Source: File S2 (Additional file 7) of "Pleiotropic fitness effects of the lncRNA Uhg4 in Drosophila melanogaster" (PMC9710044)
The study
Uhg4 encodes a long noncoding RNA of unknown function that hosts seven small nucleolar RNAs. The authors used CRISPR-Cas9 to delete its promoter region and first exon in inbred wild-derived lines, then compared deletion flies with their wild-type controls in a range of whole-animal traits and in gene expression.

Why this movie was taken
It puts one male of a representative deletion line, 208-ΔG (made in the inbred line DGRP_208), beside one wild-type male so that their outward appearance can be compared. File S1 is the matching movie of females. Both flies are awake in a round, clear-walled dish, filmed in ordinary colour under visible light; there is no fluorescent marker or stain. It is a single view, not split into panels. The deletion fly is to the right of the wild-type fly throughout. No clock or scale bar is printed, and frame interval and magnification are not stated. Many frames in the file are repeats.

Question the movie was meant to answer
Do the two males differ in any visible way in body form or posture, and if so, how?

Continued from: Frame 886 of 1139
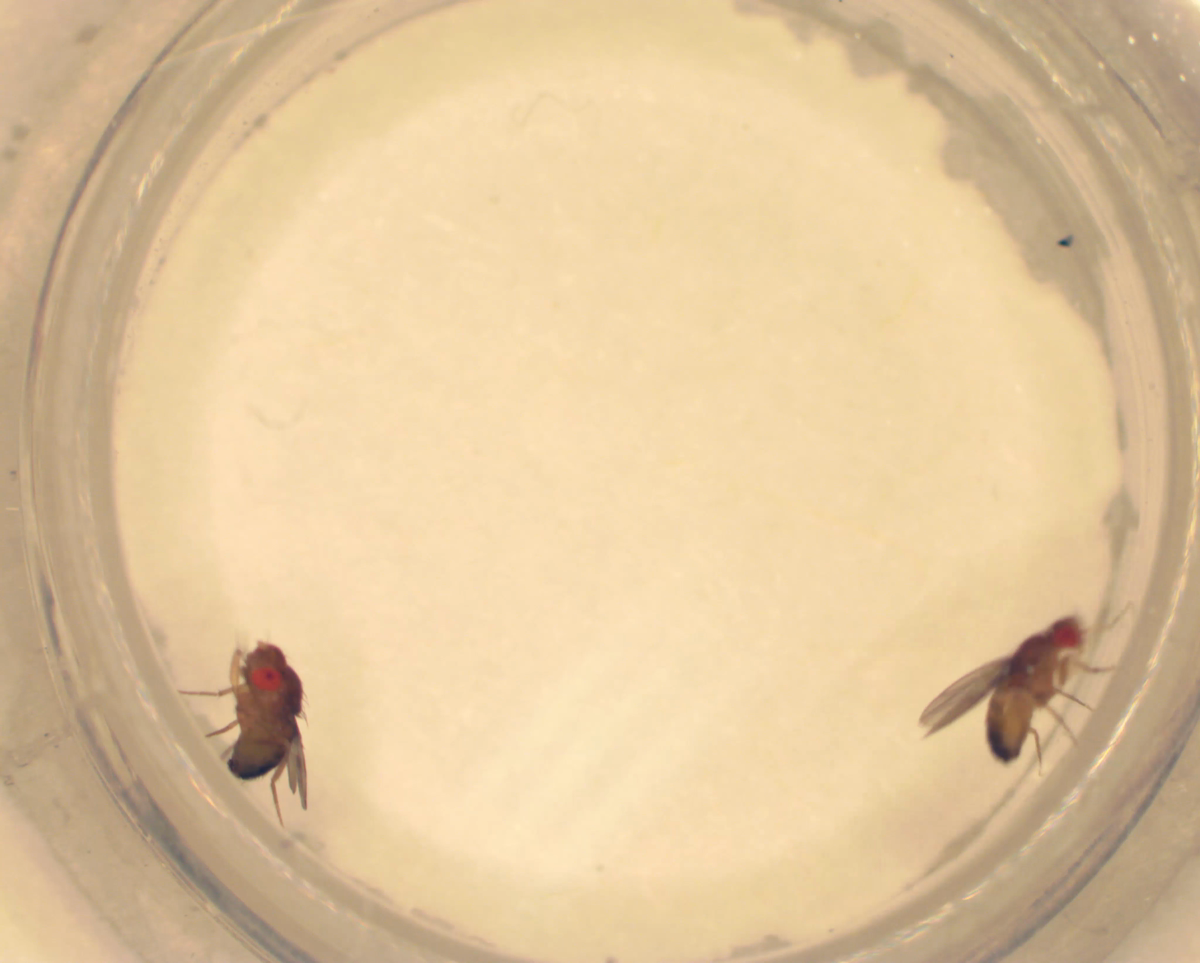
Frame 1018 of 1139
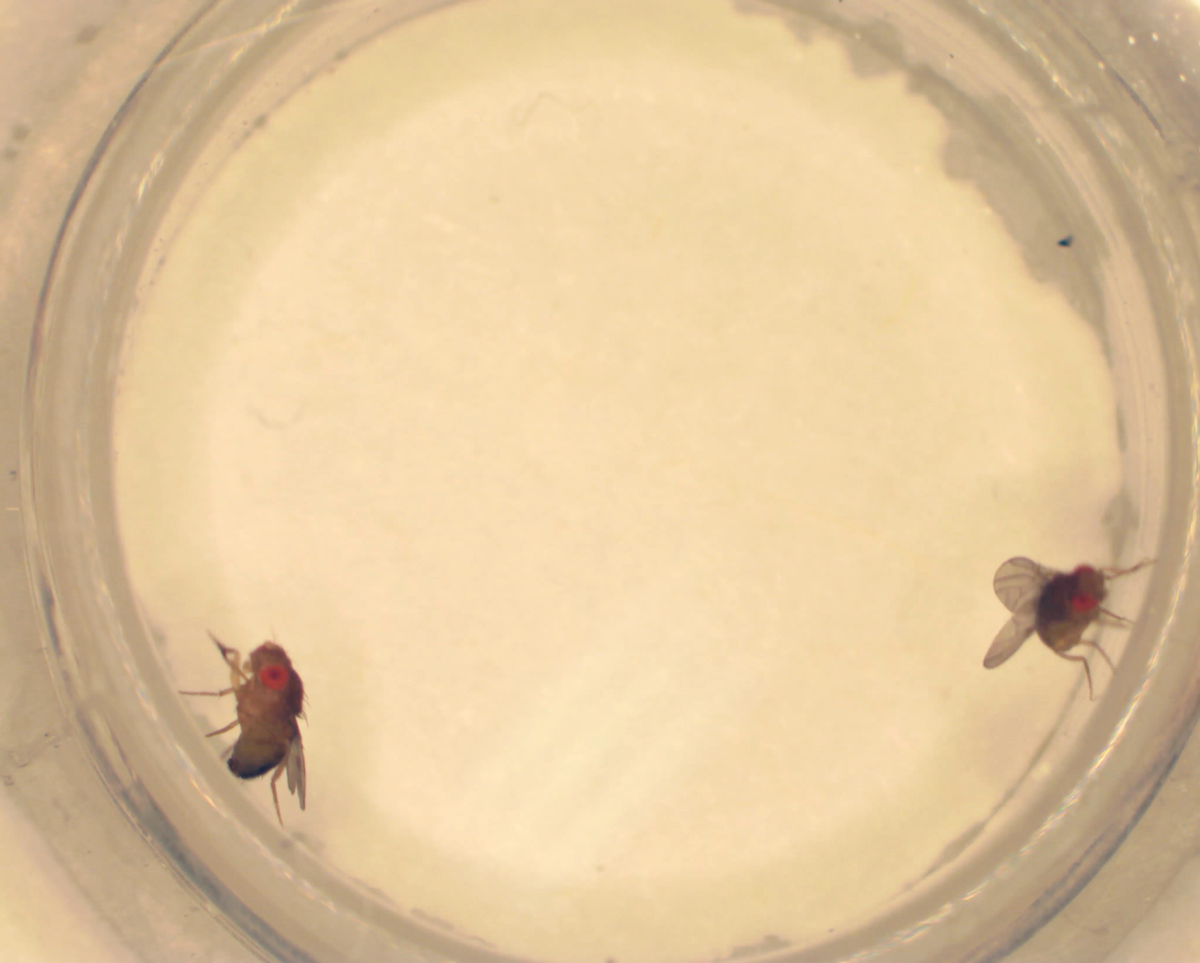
The 208-ΔG male ends his walk by turning against the dish wall, and the turn shows that both wings are held out. He climbs a short way along the edge, head-up, with forelegs reaching for the wall. His body then looks shortened as he pivots, and for the rest of the interval he stays nearly in place, shifting on planted legs. The overlapping wings separate, line up again, then spread into two clear blades, one above the thorax and one behind. These changes accompany his body turns, so viewing angle probably explains most of them, supporting the earlier reading that a single blade was two wings overlapping. The last, widest spread may include some hinge movement. Involvement of both wings fits a cause shared by the two sides, such as altered flight muscle, hinge or motor control, rather than damage to one wing.

The wild-type male keeps moving his forelegs, ending with them extended ahead of his head, probably rubbing, while his wings stay folded.

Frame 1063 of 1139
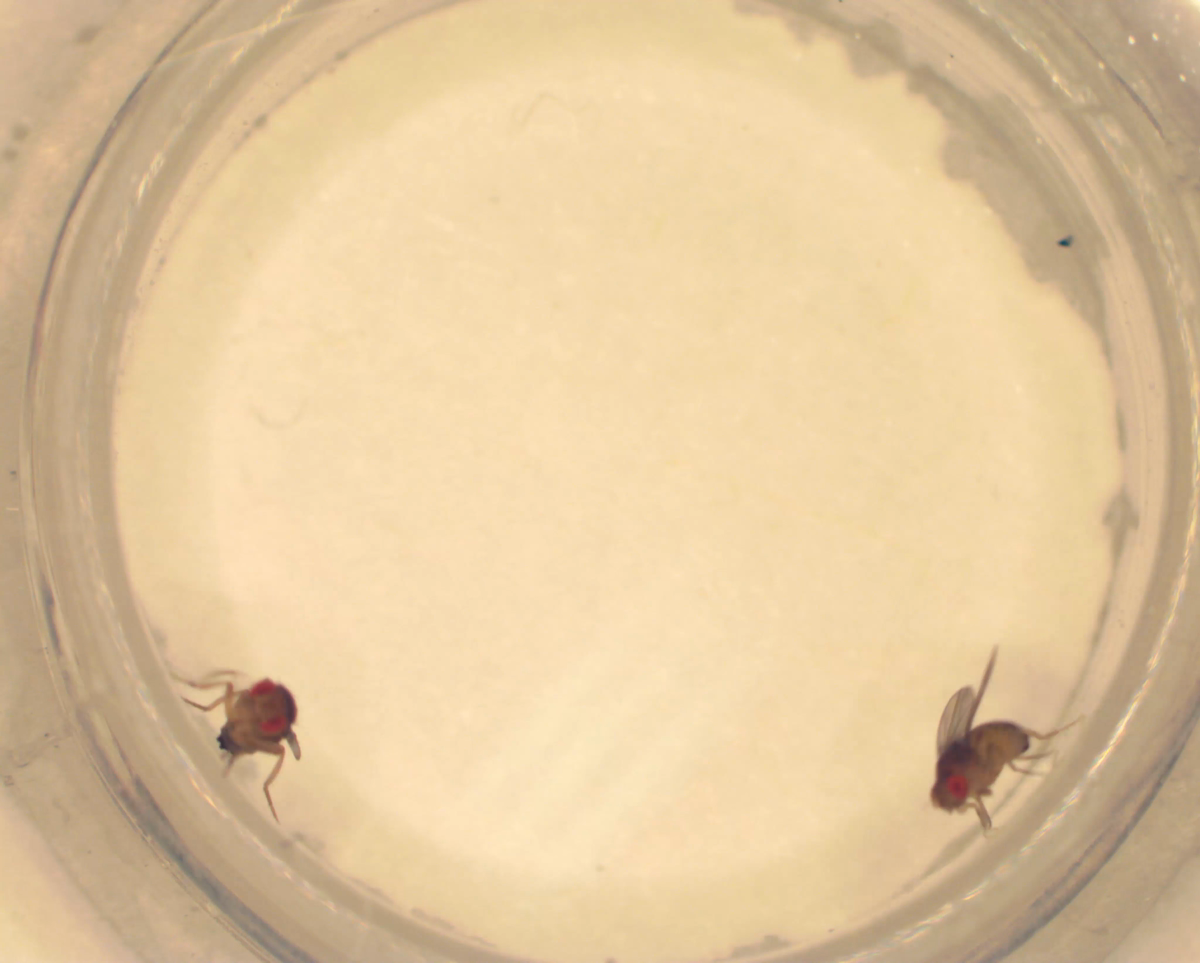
The 208-ΔG male reverses direction and walks back along the dish edge, so the turn in the last note was the start of an about-face and not the end of his walking. He pivots nearly in place until he faces the viewer, then heads down the wall for roughly one to two body lengths, ending with his forelegs together under his head, probably rubbing. Leg circuits can therefore coordinate a tight turn as well as straight walking. Both wings stay out through the whole reversal, leaving the top of his abdomen uncovered. One blade turns edge-on while the other stays broad, and their spread narrows as he swings side-on, so viewing angle probably explains most of the earlier widening.

The wild-type male keeps moving his forelegs, then abruptly turns to face the viewer late on. His body hides most of his wings, but neither projects widely, so they are probably still folded.

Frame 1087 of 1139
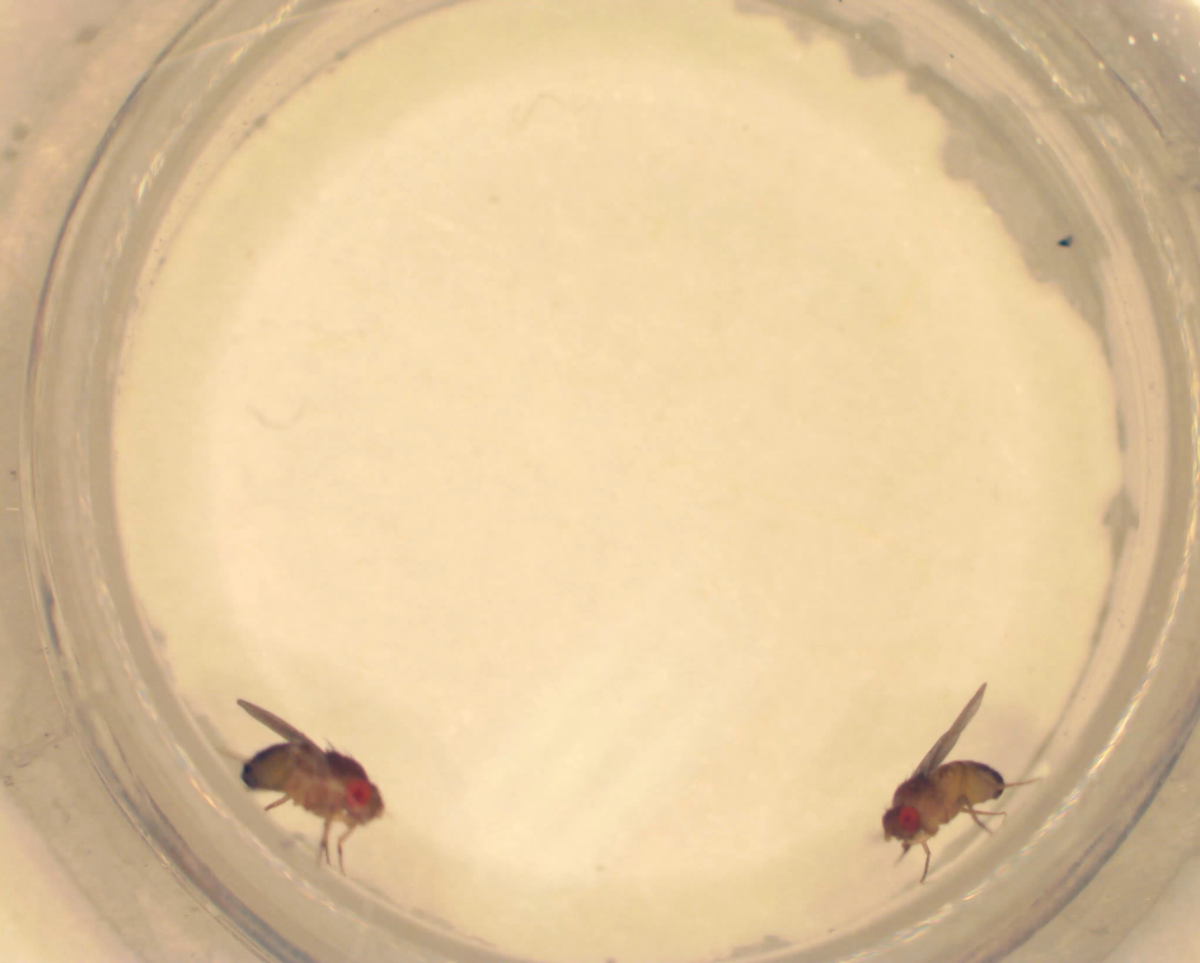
The wild-type male switches from grooming to walking, and his wings trail over his abdomen as he goes. He first braces his legs on the wall while facing the viewer, then turns side-on and steps along the dish edge, ending head-first toward the other male. A bit of wing shows on either side of his head before the turn, and afterwards a single blade slopes back above the abdomen with a visible gap, at about 23° to his body axis. A gap like this is probably ordinary rest seen from the side, because it is close to his angle while grooming and a resting wild-type female in File S1 shows a similar one.

The 208-ΔG male walks about a third of a body length toward the wild type and then nearly stops. His two blades line up into one as he turns, at about 33° to his body, still wider than the wild type's. The difference persists but looks smaller here, so a single side view could understate it. The males now face each other, though nothing shows that either is responding to the other.

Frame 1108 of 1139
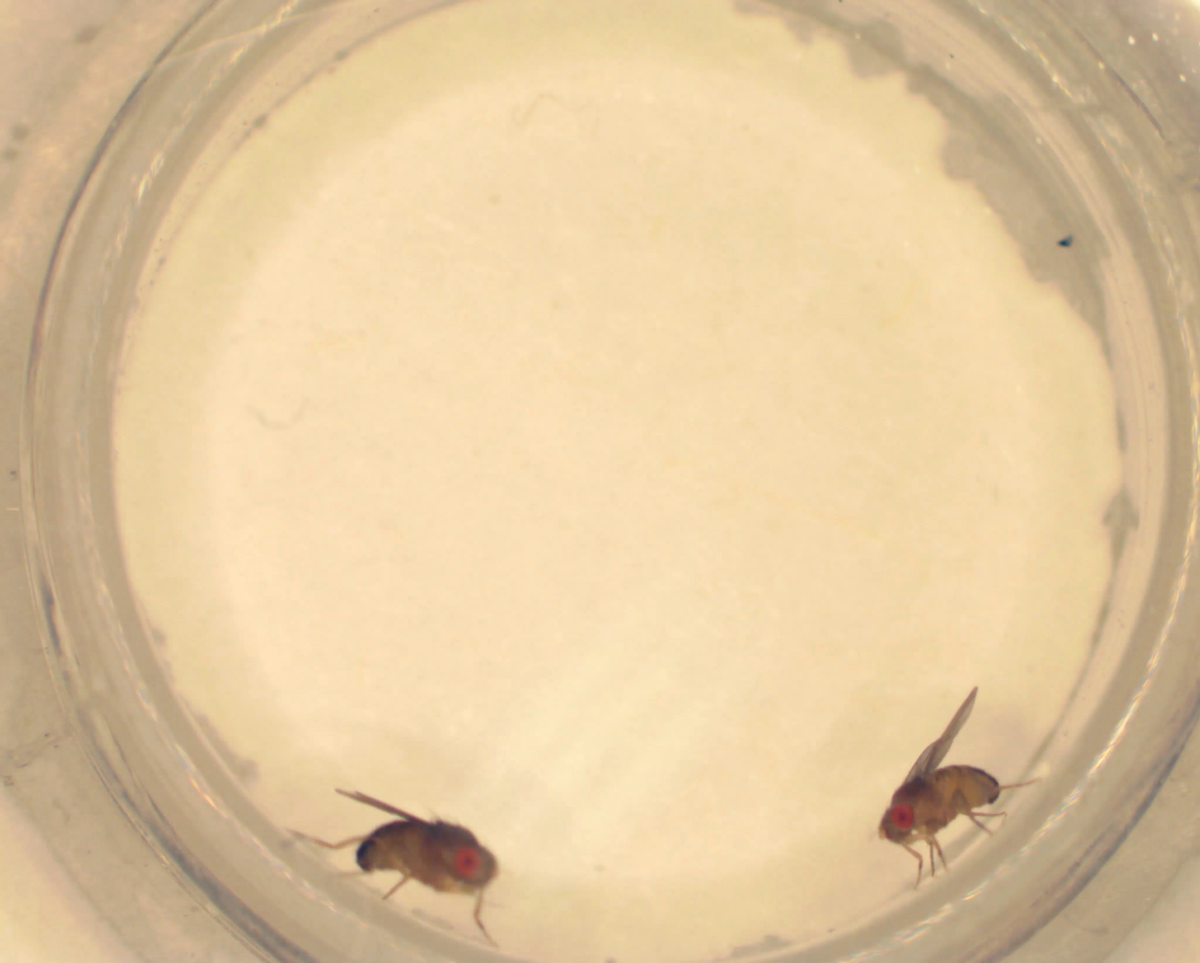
The wild-type male keeps walking along the dish edge toward the 208-ΔG male, covering about two thirds of a body length with a hind leg stretched out behind him. His body levels slightly from head-down and his wings level somewhat more, their angle to the body easing from about 23° to 17°. A small settling at the hinge or a change in view could account for that. He shows a thin blade, as expected if both wings lie flat and are seen edge-on over a down-curved abdomen.

The 208-ΔG male stays in place, shifting only his forelegs. His wings rise at a clearly steeper angle, about 35° to his body, and leave his abdomen uncovered. With both males side-on, the posture difference therefore remains, at up to about twice the wild-type angle, though this view hides any sideways spread. His foreleg movements could be a response to the approaching male or ordinary rubbing or stepping; nothing in his wings changes as the distance closes.

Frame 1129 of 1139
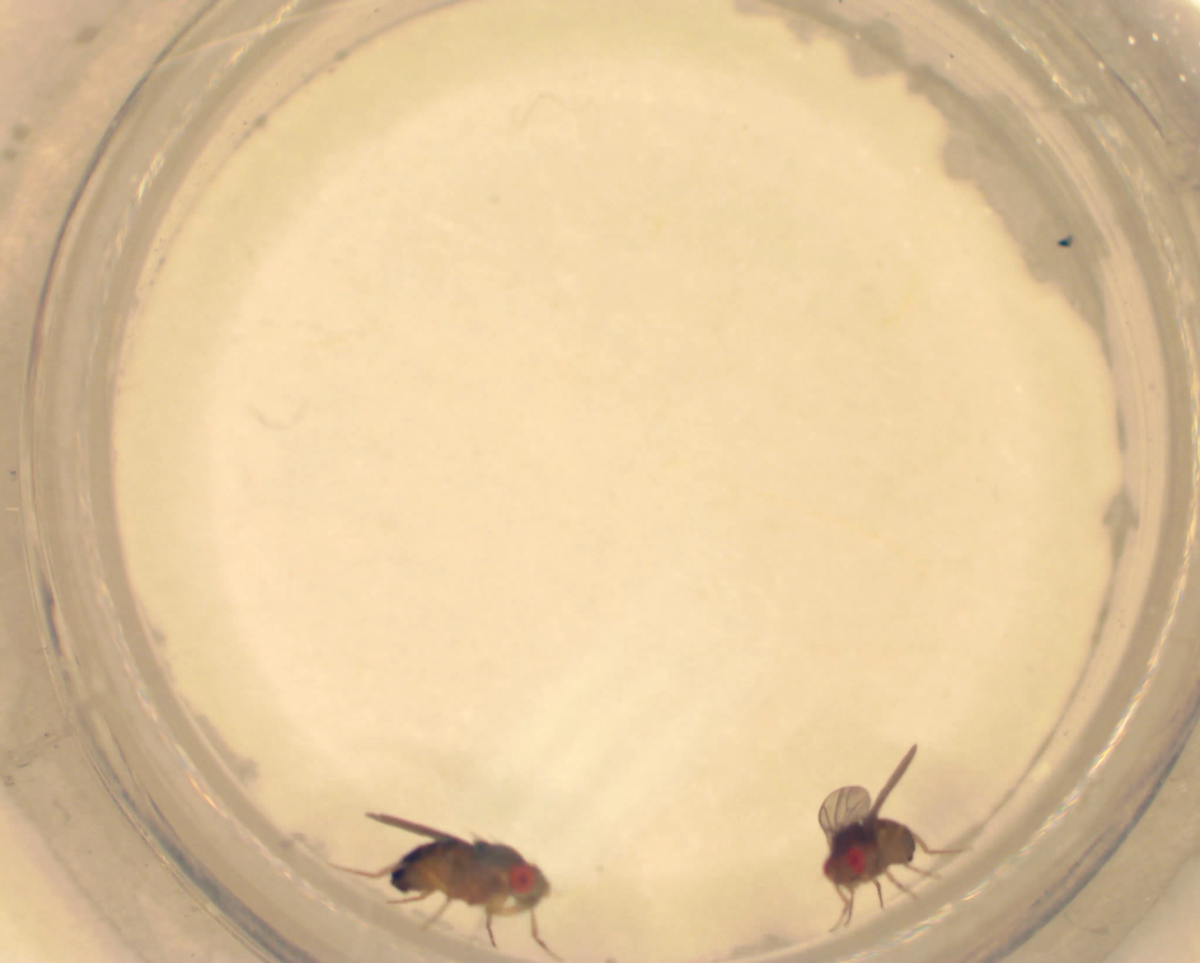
The 208-ΔG male turns partly toward the viewer, and his lined-up wings separate into two blades, so both wings are held up and out from the thorax. One shows its face, with veins visible in a clear, fully expanded membrane, while the other is nearly edge-on, and the abdomen lies uncovered. The turn comes with a step of almost half a body length toward the wild-type male, and he edges closer after it with the spread almost unchanged, so body rotation probably explains most of the separation. A wing threat at the approaching male could add to it, but the same posture appeared when he was facing away.

The wild-type male steps forward, then draws back about a fifth of a body length just as the other male turns and advances, then comes forward again by more than he lost. The timing suggests a brief reaction to his neighbour, though one coincidence cannot show it. His wings show a little more of their surface as he draws back, then return to a narrow blade. Close approach leaves the contrast intact, fitting altered resting posture with hinge, flight-muscle or motor control still unresolved. One male per genotype cannot tie it firmly to Uhg4.

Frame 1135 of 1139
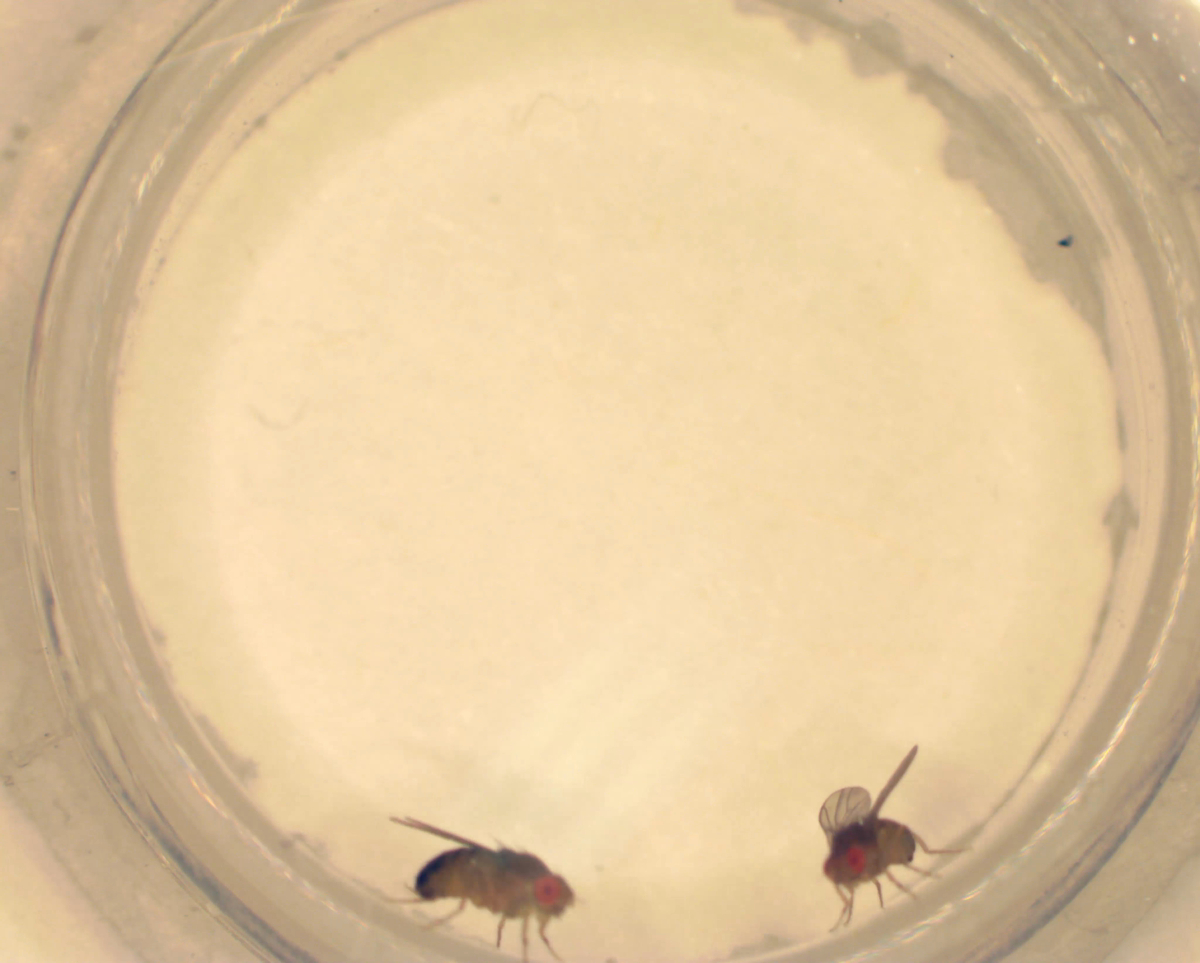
The 208-ΔG male stands still and holds both wings up and out at unchanged angles while the wild-type male steps closer. With his thorax and legs fixed, body rotation cannot account for the spread in this interval, so his hinge and muscles, passively or actively, are keeping the wings there. A sustained threat at the approaching male would look the same here, but his earlier posture while facing away still makes an altered resting position more likely.

The wild-type male advances a fraction of a body length, draws in his trailing hind leg and tips slightly head-down. His wings tilt with his thorax, and their tips now separate slightly in side view, which shows two nearly aligned wings behind him. A small roll or slight parting could cause this; neither approaches the wide spread of the 208-ΔG male.

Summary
A fly rests its wings through hinge plates, steering muscles and their motor neurons, with the indirect flight muscles quiet. The wild-type male keeps his wings trailing narrowly behind his thorax through a long foreleg-grooming period, apart from one sharp twist when the other male approaches (by frame 139), after which his wings come back together (by 157). He starts walking between frames 1063 and 1087, and draws back briefly as the other male turns toward him (between 1108 and 1129).

The 208-ΔG male holds both wings up and out from frame 1. He walks toward his neighbour (121–139), turns away (by 301), probably grooms and then stands (to 445), walks (454–463 and a little beyond), probably grooms (613–826), walks along the wall (from shortly after 826, slowing by 886), turns (by 1018), reverses (by 1063) and meets the approaching wild type (1087–1135). The wings mostly move with his thorax, but between 673 and 826 they part and draw back while his thorax is still, so the hinge can move. They never fold over his abdomen. His legs support, step, turn and probably groom, so any fault seems largely restricted to the wing hinge, flight muscles or their control. No real-time scale is given, and repeated frames can imitate pauses.

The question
Yes: the two males differ in wing posture. The 208-ΔG male carries both wings raised and spread, leaving his abdomen uncovered, while the wild-type male's wings lie narrowly over or behind his. Frames 1, 445, 1018 and 1135 show this most clearly. In side views such as 673 and 1108 the deletion male's wings line up and the contrast shrinks to roughly 33–37° from the body axis, against 14–23° in the wild type. Its persistence while he faces away or stands far off argues against a threat display, and so does File S1, where the 208-ΔG female also holds her wings in a wide V and the wild-type female does not. Head, eyes, legs and stance look grossly similar. The movie answers clearly for these two individuals, but only partly for Uhg4, because one fly per sex and genotype cannot establish cause or frequency.

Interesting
First, wing rest fails while leg behaviour looks intact and the hinge still moves. This argues against a locked joint and leaves a defect in flight muscle, hinge mechanics or wing motor control; in other flies, flight-muscle overcontraction goes with upheld wings and loss of flight [PMC5633399]. Perhaps flight muscle is unusually sensitive to lost snoRNAs. I am confident of the dissociation but not of its cause. Flight tests, thorax muscle sections and separate rescue with the long noncoding RNA or the snoRNAs would help.

Second, the wild-type male stays nearly in place, probably grooming, for most of the movie, while the deletion male walks repeatedly. In File S1 the deletion female likewise moves about while the wild-type female stays put until late. Uhg4 loss might alter activity or grooming, or these may be individual differences. Confidence is low; automated tracking of many isolated flies would test it.

Third, the wild-type male's dark abdomen tip looks more extensive than the deletion male's in side view (673), whose abdomen also appears paler, and the deletion female looks paler too. Age, feeding, viewing angle or reduced pigmentation could explain this, and the overall difference fades when the deletion male turns toward the viewer. Confidence is low; age-matched flies should be imaged in a fixed orientation and their pigmented area measured.

